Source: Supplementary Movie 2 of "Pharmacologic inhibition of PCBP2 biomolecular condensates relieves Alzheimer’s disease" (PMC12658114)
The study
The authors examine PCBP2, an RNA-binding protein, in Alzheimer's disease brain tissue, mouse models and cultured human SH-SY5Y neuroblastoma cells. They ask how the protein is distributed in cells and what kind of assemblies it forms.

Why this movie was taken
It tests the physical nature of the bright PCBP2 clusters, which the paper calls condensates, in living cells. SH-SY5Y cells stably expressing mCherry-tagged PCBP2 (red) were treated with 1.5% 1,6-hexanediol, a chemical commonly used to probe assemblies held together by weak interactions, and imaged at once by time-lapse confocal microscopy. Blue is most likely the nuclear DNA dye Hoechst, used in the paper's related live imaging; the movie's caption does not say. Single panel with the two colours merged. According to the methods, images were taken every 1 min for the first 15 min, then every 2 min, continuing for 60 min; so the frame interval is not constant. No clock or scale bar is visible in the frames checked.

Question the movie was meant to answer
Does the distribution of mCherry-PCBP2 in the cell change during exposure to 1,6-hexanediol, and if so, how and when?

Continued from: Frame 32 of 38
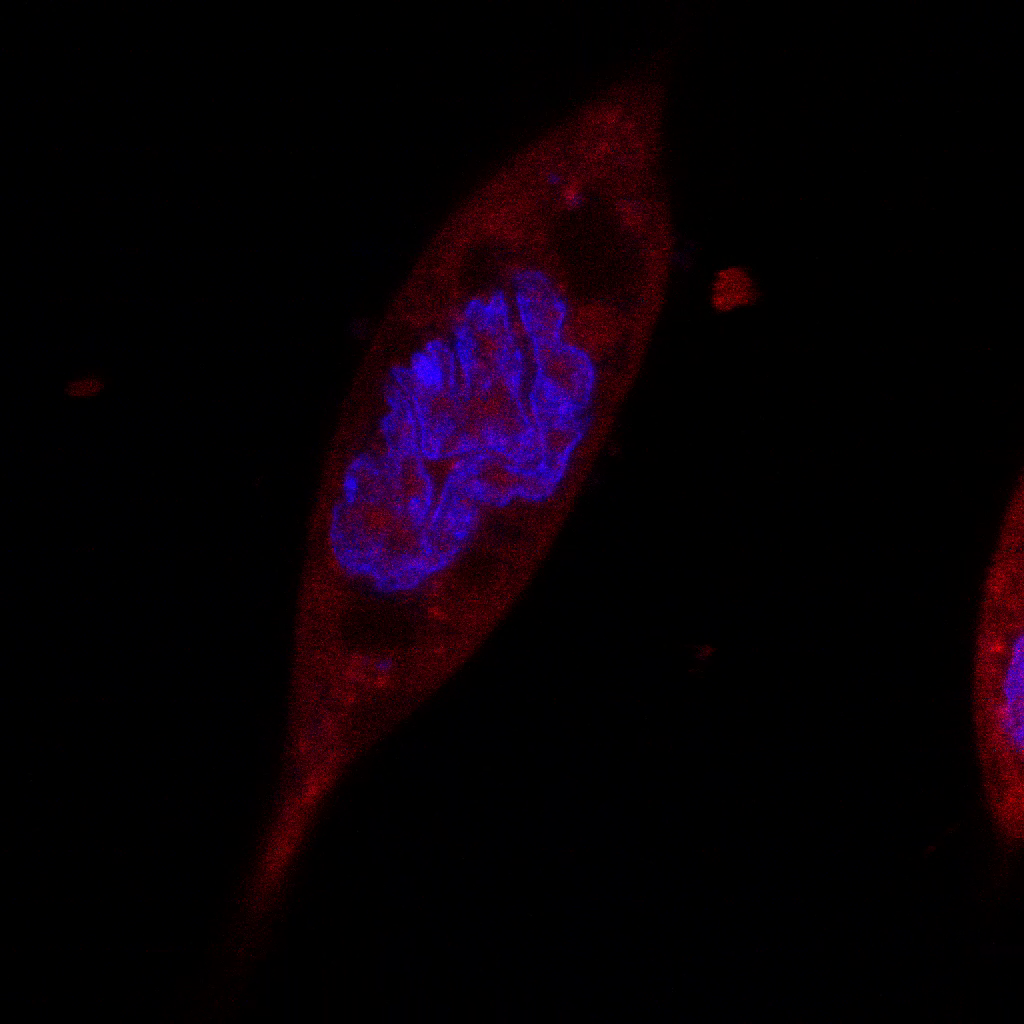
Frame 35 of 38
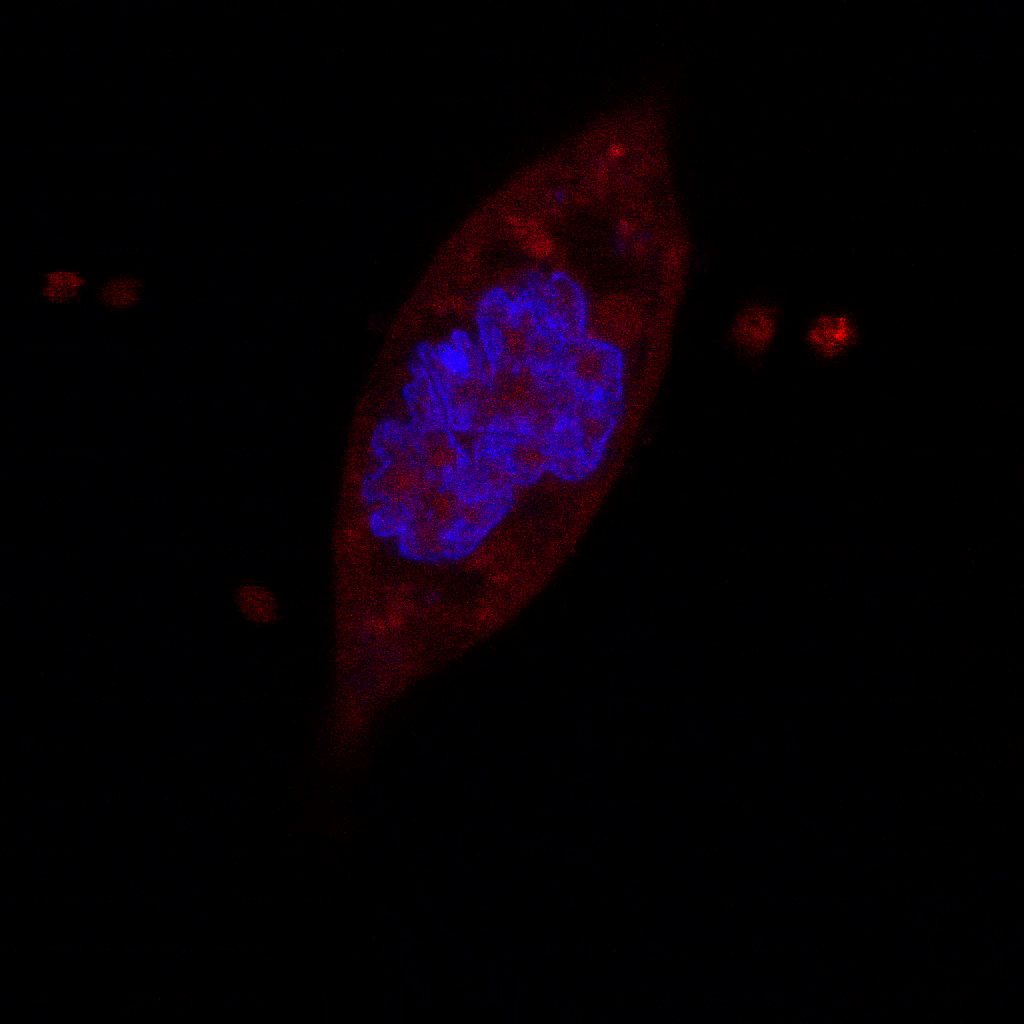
PCBP2 clusters still resist hexanediol at about 53 minutes. A compact punctum near the blunt tip is distinct for three successive time points, and a new, less compact patch appears between the nucleus and the nearby vacuole. The smooth patch at the nuclear shoulder is still there. The cytoplasmic pool falls about a tenth below its level of the previous half-dozen time points in the latest interval, so there is still no sign of wholesale release.

For the first four minutes the cell body is nearly steady while the visible process keeps shortening, and puncta at its base grow brighter, as withdrawing cytoplasm or movement into the section would cause. Within the latest two-minute interval the process and those puncta disappear, the cell outline shortens by almost a fifth, the nucleus shifts toward the blunt end, and the neighbour leaves view. The preceding steady shortening makes rapid final retraction plausible, and the blunt tip hardly moves. But the long nuclear cleft closes and the dilute signal drops at the same time, so a changed optical section probably explains part of it. The lost puncta therefore cannot be counted as dissolved.

The nucleus stays intact and scalloped. More extracellular PCBP2-positive bodies, now rounder and without DNA dye, drift into view, consistent with shed blebs or debris of unknown origin.

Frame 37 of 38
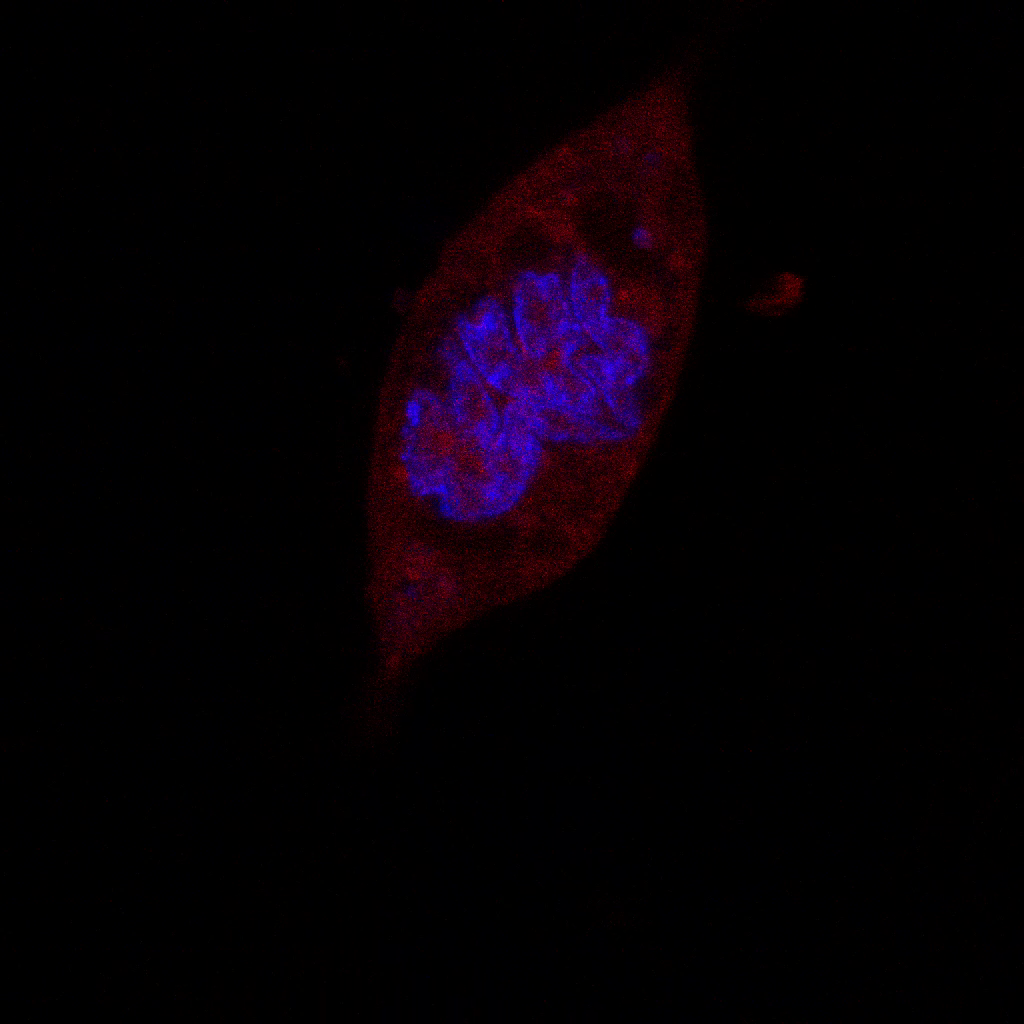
PCBP2 is now at its most even in this section so far, after about 57 minutes in hexanediol, but this is weak evidence for late dissolution. The blunt-tip punctum and the patch beside the vacuole are both gone at the first new time point. Other bodies then appear briefly: a small punctum near the flank and one in the nuclear cleft. The long-standing patch at the nuclear shoulder sharpens and brightens at the same time point, then softens again, as a body crossing the focal plane would. By the current frame only faint spots remain around the nucleus and a weak patch at the tapered end. The cytoplasmic pool is dimmer than at the start, with no rise that matches the losses.

The nuclear profile is about 15% smaller than four minutes ago, with deeper, petal-like furrows, and the vacuoles near it become clearer. Its DNA dye has not become denser, as it should if the whole nucleus had compacted, so a different optical section probably explains most of this sudden change and perhaps the missing clusters. Further envelope buckling may contribute. The DNA-dye spot beside the vacuole stands out with little PCBP2, so dye-positive compartments need not contain clusters.

The cell outline shortens further toward the blunt end. Most extracellular bodies leave view and the remaining one changes shape, as drifting debris would.

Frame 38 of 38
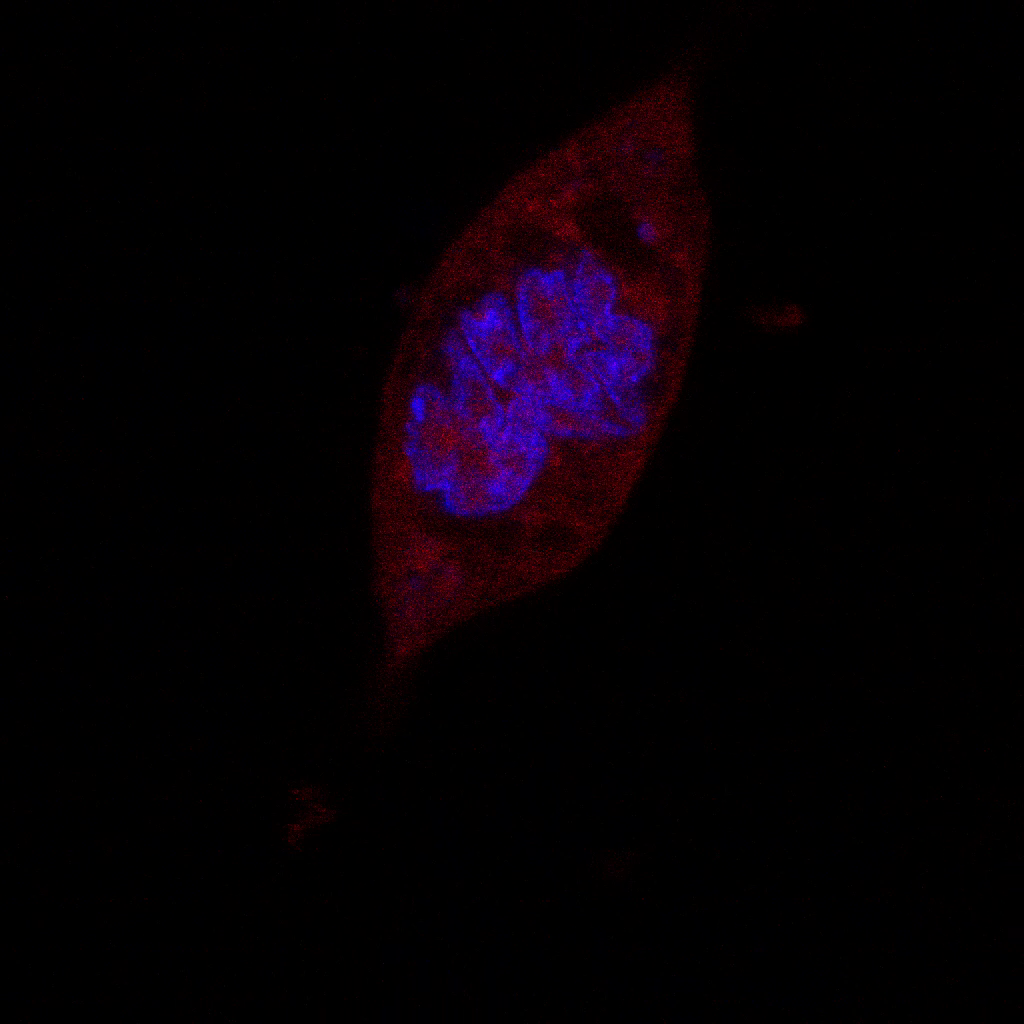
PCBP2 stays mostly dilute in this section at about 59 minutes, with no bright, compact cluster in view. The weak patch at the tapered end persists among DNA-dye spots, and the patch at the nuclear shoulder fades slightly. Cytoplasm and nucleus both brighten by about 5%, no more than the usual swing between time points, so this does not report a release. The cytoplasm remains about a tenth dimmer than at the start, so bleaching, protein loss or focus could mask a small one.

The nucleus keeps its lobes and furrows and the vacuoles remain, so the cell is stressed but has not visibly ruptured. One extracellular PCBP2-positive body dims and another irregular one appears beyond the tapered end, probably drifting debris.

Across the movie, small clusters repeatedly outlast or return during hexanediol exposure, which argues against rapid, complete dissolution and fits gel-like, solid or membrane-enclosed bodies. But bright, compact clusters become rare after about 19 minutes, and the puncta that return are mostly fainter, so slow partial loss is likely enough to be taken seriously. A single drifting optical section, without an untreated baseline here, cannot separate that from clusters lying out of plane.

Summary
PCBP2, an RNA-binding protein, starts in two states in this SH-SY5Y cell: a dilute pool in cytoplasm and nucleus, and about a dozen bright cytoplasmic clusters, the largest smooth and round. 1,6-Hexanediol weakens hydrophobic contacts, so loosely held assemblies should release PCBP2. The two largest clusters leave view within about 5 minutes. Strongly contrasted small clusters stay as numerous as at the start, or more so, for the first 10 minutes, drop to about half by 14 minutes, and number three or fewer from about 19 minutes on. Fainter puncta return by 27 minutes, one compact punctum is still present near 53 minutes, and by 59 minutes only weak patches remain.

The dilute pool brightens by roughly 10–20% between 9 and 31 minutes, then falls to about a tenth below its start. Clusters held only about 14% of the cytoplasmic signal, so the rise is the size that release could give. But the nuclear pool and DNA dye rise about as much while the nuclear profile shrinks by a fifth, so concentration in a shrinking cell, or focus, could give it too. The long process shortens and the cell rounds late in the movie.

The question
Yes, the distribution changes: PCBP2 goes from bright, compact clusters (frame 1) to fewer, dimmer puncta (frames 15 and 22), one clear punctum (frame 35) and a nearly even signal (frame 38). The overall direction fits gradual, incomplete dissolution. The clusters' survival for tens of minutes argues against rapid, complete dissolution.

The movie answers only partly. It shows how and when the visible pattern changes, but not why. Clusters disappear abruptly and return, the optical section drifts, and there is no untreated control here. In the paper's other movie, whose caption mentions no hexanediol, the number of bright clusters and the nuclear size stay nearly constant while the dilute signal slowly fades. That suggests the changes here are not routine, but its timing is unknown and its focus is steadier. Dissolution, movement out of plane and bleaching cannot be fully separated, so the material state remains unproven.

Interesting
The nucleus changes from mostly smooth with one deep infolding (frame 1) to pleated and lobed (frames 15–38), and its profile shrinks steadily over the first half hour. The envelope is probably buckling around a smaller volume; 1.5% hexanediol also reduced nuclear size in mouse embryonic stem cells at 10 and 30 minutes (PMC8369800). I am fairly confident of the folding and early shrinkage, less of the cause; the sudden drop near 55 minutes is probably a change of section. Lamin and actin imaging in z-stacks, with vehicle and osmotic controls, would test it.

DNA-dye spots repeatedly neighbour PCBP2 puncta, occasionally overlapping, but also occur without them (frames 15 and 38). Some clusters may contact or occupy acidic compartments, which would make hexanediol resistance misleading. Confidence is low. LysoTracker or LAMP1 co-imaging, a pH-sensitive tag and lysosomal inhibition could decide.

A smooth PCBP2 patch sits at the nuclear shoulder from about 21 minutes to the end (frames 22–38), near where the broad body vanished at 5 minutes, and sharpens once (frame 36). It may be that body out of focus, which would mean its loss was not dissolution. Z-stacks would decide.

mCherry-PCBP2 bodies without DNA dye appear outside the cell, mainly after 35 minutes (frames 26–38). They could be blebs, vesicles or fragments of dying cells. Their presence is clear, their origin unknown, since no budding was seen. Wide-field volumetric imaging with membrane and viability dyes, plus analysis of the medium, would help.

